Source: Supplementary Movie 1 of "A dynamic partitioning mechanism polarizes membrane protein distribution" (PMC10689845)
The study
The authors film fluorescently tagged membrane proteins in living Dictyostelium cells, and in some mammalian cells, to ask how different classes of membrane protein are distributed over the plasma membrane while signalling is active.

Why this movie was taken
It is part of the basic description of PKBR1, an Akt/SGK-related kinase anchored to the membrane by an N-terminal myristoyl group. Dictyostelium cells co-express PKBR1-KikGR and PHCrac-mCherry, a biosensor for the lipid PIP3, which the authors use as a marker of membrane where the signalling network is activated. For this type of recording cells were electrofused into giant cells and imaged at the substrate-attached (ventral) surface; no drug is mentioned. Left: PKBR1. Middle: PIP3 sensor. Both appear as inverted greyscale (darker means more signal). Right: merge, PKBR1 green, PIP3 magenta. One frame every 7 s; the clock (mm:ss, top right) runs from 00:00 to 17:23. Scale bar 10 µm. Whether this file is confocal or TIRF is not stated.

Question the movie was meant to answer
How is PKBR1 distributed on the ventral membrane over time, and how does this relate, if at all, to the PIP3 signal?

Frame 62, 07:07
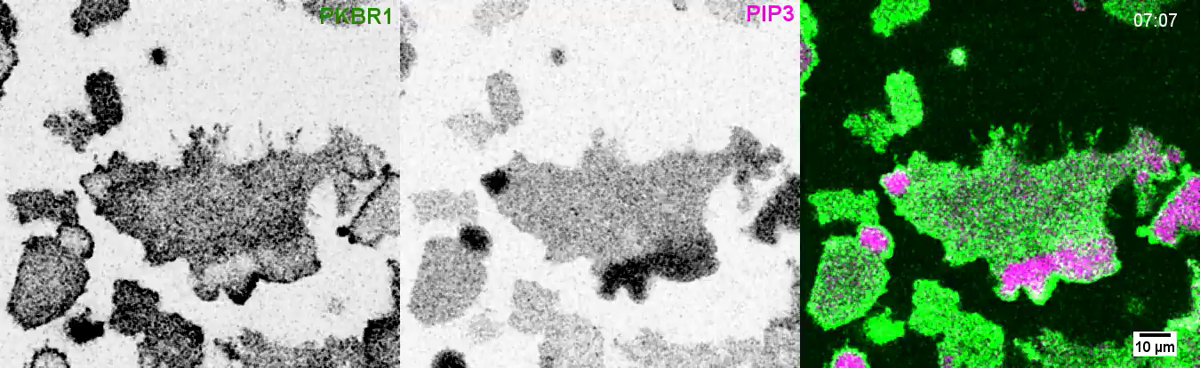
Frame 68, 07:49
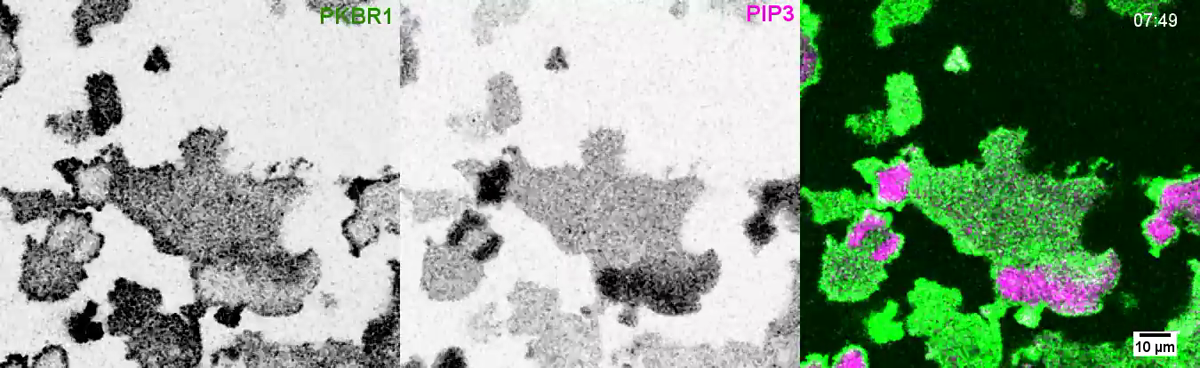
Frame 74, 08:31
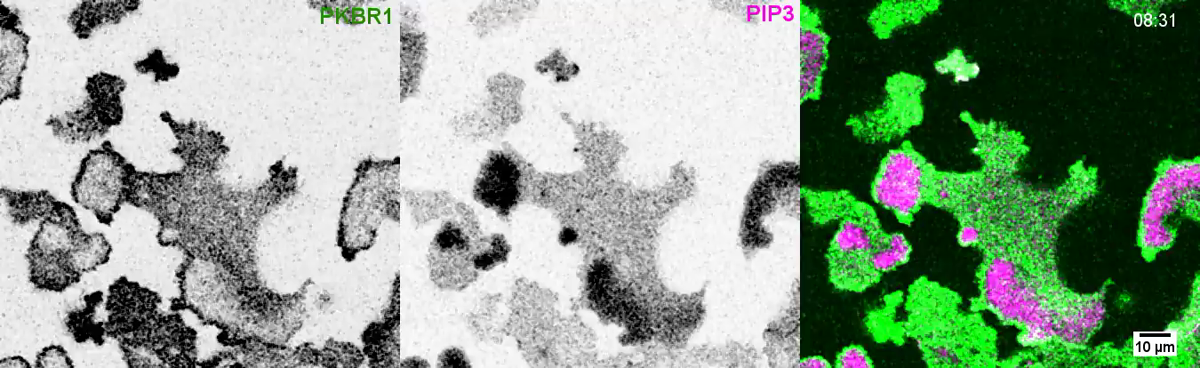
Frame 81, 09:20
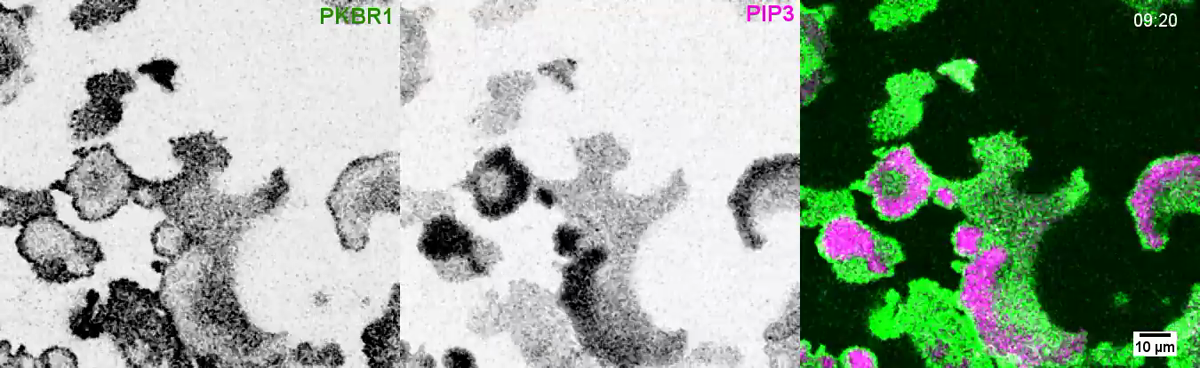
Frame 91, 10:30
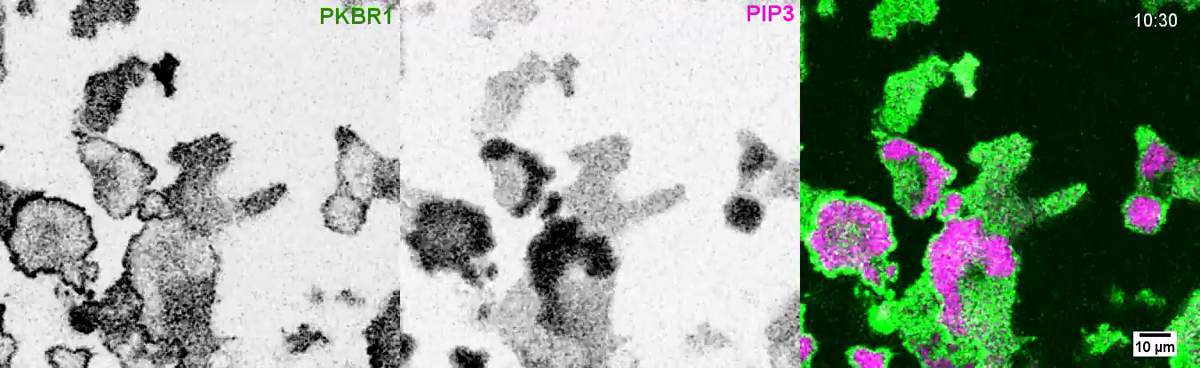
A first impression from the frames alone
Two opposite wakes: PKBR1 overshoots behind one front and undershoots behind another. Frames: behind the lower front, beside the withdrawing bay, PKBR1 forms a dense arc that looks stronger than in the distant quiescent body. Behind the outward-moving arch there is instead a zone poor in both signals. One fixed return lag cannot give both wakes. Inference: local area change may add to state-dependent exclusion, with retraction compressing back-type membrane and fast advance stretching or lifting it. Front age and the direction of PKBR1 displacement are alternatives.

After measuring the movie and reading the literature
Unequal kinase levels behind two signalling waves
In one giant amoeba, a membrane-anchored kinase stayed much higher behind one signalling wave than behind a later one of similar strength, but the membrane behind the first wave also stayed high afterwards, so this may reflect regional differences rather than two kinds of wave.

What limits this report comes first. It rests on two wakes in one cell. No uniform membrane marker was imaged in that cell, true strain cannot be measured, and the test closest to a real overshoot (same place, later) did not support it robustly.

PKBR1 is held in the membrane by a lipid anchor and leaves PIP3-rich fronts. The first reader saw it return too strongly behind one front (frames 62-77) and too weakly behind another (frames 98-111). The difference is real: at all four PIP3 thresholds tried, the lower wake is well above the arch wake (0.93-1.18 against 0.57-0.66 of the cell's non-front median). The fronts were similar in PIP3 peak, PKBR1 trough, decay and duration, so one fixed return delay is hard to reconcile with these two cases.

'Overshoot' is less secure. It vanishes against the cell median at the strictest threshold and grows where residual PIP3 is included. The region simply stays high: compared with the same place about 70 s later the lower wake is 0.95 and the arch 0.91 (27 and 35 surviving blocks). Part of the arc is ordinary rim brightness, and a dense patch was present earlier. The zone poor in both signals is only a small core.

Local compression or stretching has weak support: the association is slight (rho -0.16 over 1312 events, -0.13 over 1515) and changes sign between periods. The most consistent correlate is PKBR1 in nearby long-quiescent membrane (rho about 0.4 in five of five periods), which may be shared brightness; nearby levels hardly differ between the two wakes.

In Movie 4, the lipidated fragment PKBR1N150 also leaves low wakes, refilling in three of four windows; the enclosed ring does not refill, and no overshoot appeared. cAR1 wakes stay near 1, but in small cells.

I favour regional unevenness of PKBR1, with slow return behind the arch (about 50%). This is inference; simulations did not reproduce both wakes.

The paper partly contains this. Its Fig. 1 kymograph shows low PKBR1 behind waves, and its simulation shows slow recovery ending above the earlier level and accumulation ahead of waves. Earlier work described PTEN returning as gradients over about 60 s. What remains is a two-wake difference that needs more cells and a uniform marker.

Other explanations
1. Local area change (first reader), about 15-20%. For: local footprint fell in the lower window (-0.17) and was flat in the arch (0.01); rho -0.74 and -0.46 in two movie-1 periods. Against: overall rho -0.16 (1312 events) and -0.13 (1515), positive in several other periods of both movies; edge compression did not improve the simulation. Footprint is not strain.
2. Slow back-state recovery after a wave, about 40% for the arch. For: a relaxation of 0.03 per s gives back-only r 0.54 in the arch; 3 of 4 Movie 4 windows rise with time since PIP3 loss (113 to 166, 125 to about 190, 110 to 170); the paper's simulated B recovers slowly. Against: r 0.04 for the lower wake; the fourth Movie 4 window (enclosed ring) falls 117 to 99 and unvisited membrane there is 110, so it shows no local deficit or refill; same-place recovery in the arch is only about 9-17%.
3. In-plane displacement ahead of fronts and diffusion-limited refill, about 30%. For: photoconversion in the paper; diffusion gives back-only r 0.31-0.40 in the lower wake. Against: -0.17 to -0.21 in the arch, fragile moving boundaries, and a first version that failed.
4. Focus, thickness or ventral lift, about 15% for the wakes, 60% for the doubly dark core. For: wake PKBR1 correlates with residual sensor signal in movie 1 (rho 0.42). Against: -0.26 in Movie 4; sensor flat along the PKBR1 gradient; cAR1 wakes 0.99-1.06 after a front value of 0.97, but in small cells.
5. Residual PIP3 tail at the lower front, about 25% for the apparent overshoot: it grows with threshold.
6. Front strength or age. Peak rho -0.31 and trough 0.38 in movie 1, duration -0.10, decay -0.01; but these properties are similar in the two wakes.

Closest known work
PMC10689845 (source; opened): nearest. Same movie and protein; plots low PKBR1 behind waves, and simulates slow recovery ending above the pre-wave level and accumulation ahead. Left as new: only the measured difference between 2 wakes of one cell with similar fronts.
PMC3199247 (opened, passages): PTEN enters the substrate-attached membrane as gradients from the perimeter, depleted-to-rich transition averaging 60 s; PIP2 label rises behind a retracting wave. Same: graded, tens-of-seconds return of back components. Differs: exchanging protein, no comparison of wakes.
PMC7614961 (opened, passages): membrane stretch and delamination in PIP3 cups; relevant only to the lift rival.
PMC6203803, PMC8855053, PMC11079865: search abstracts only, not opened.

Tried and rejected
PIP3 level as sole predictor of back-state PKBR1: r about 0. Footprint area as general predictor: weak and sign-changing (35). Front duration and decay: no (35). Distance to or area of old back: about 0 (38). PKBR1 before the front: rho 0.27, few blocks; the lower value (1.64) is probably rim-contaminated (38). Diffusion simulation: first version unusable (20), second fits neither pair of wakes (26). Transient overshoot by same-place comparison: not robust (41). Episode clustering: merged, no independent count (41). A one- or two-frame intensity fluctuation at f91-92 (98 against 104-105) cannot make a wake lasting f96-111. Corrected from the first version of this report: the third movie file opened is Movie 5, not Movie 7; refilling in 50-70 s is withdrawn as an in-place result; the overshoot is narrowed.

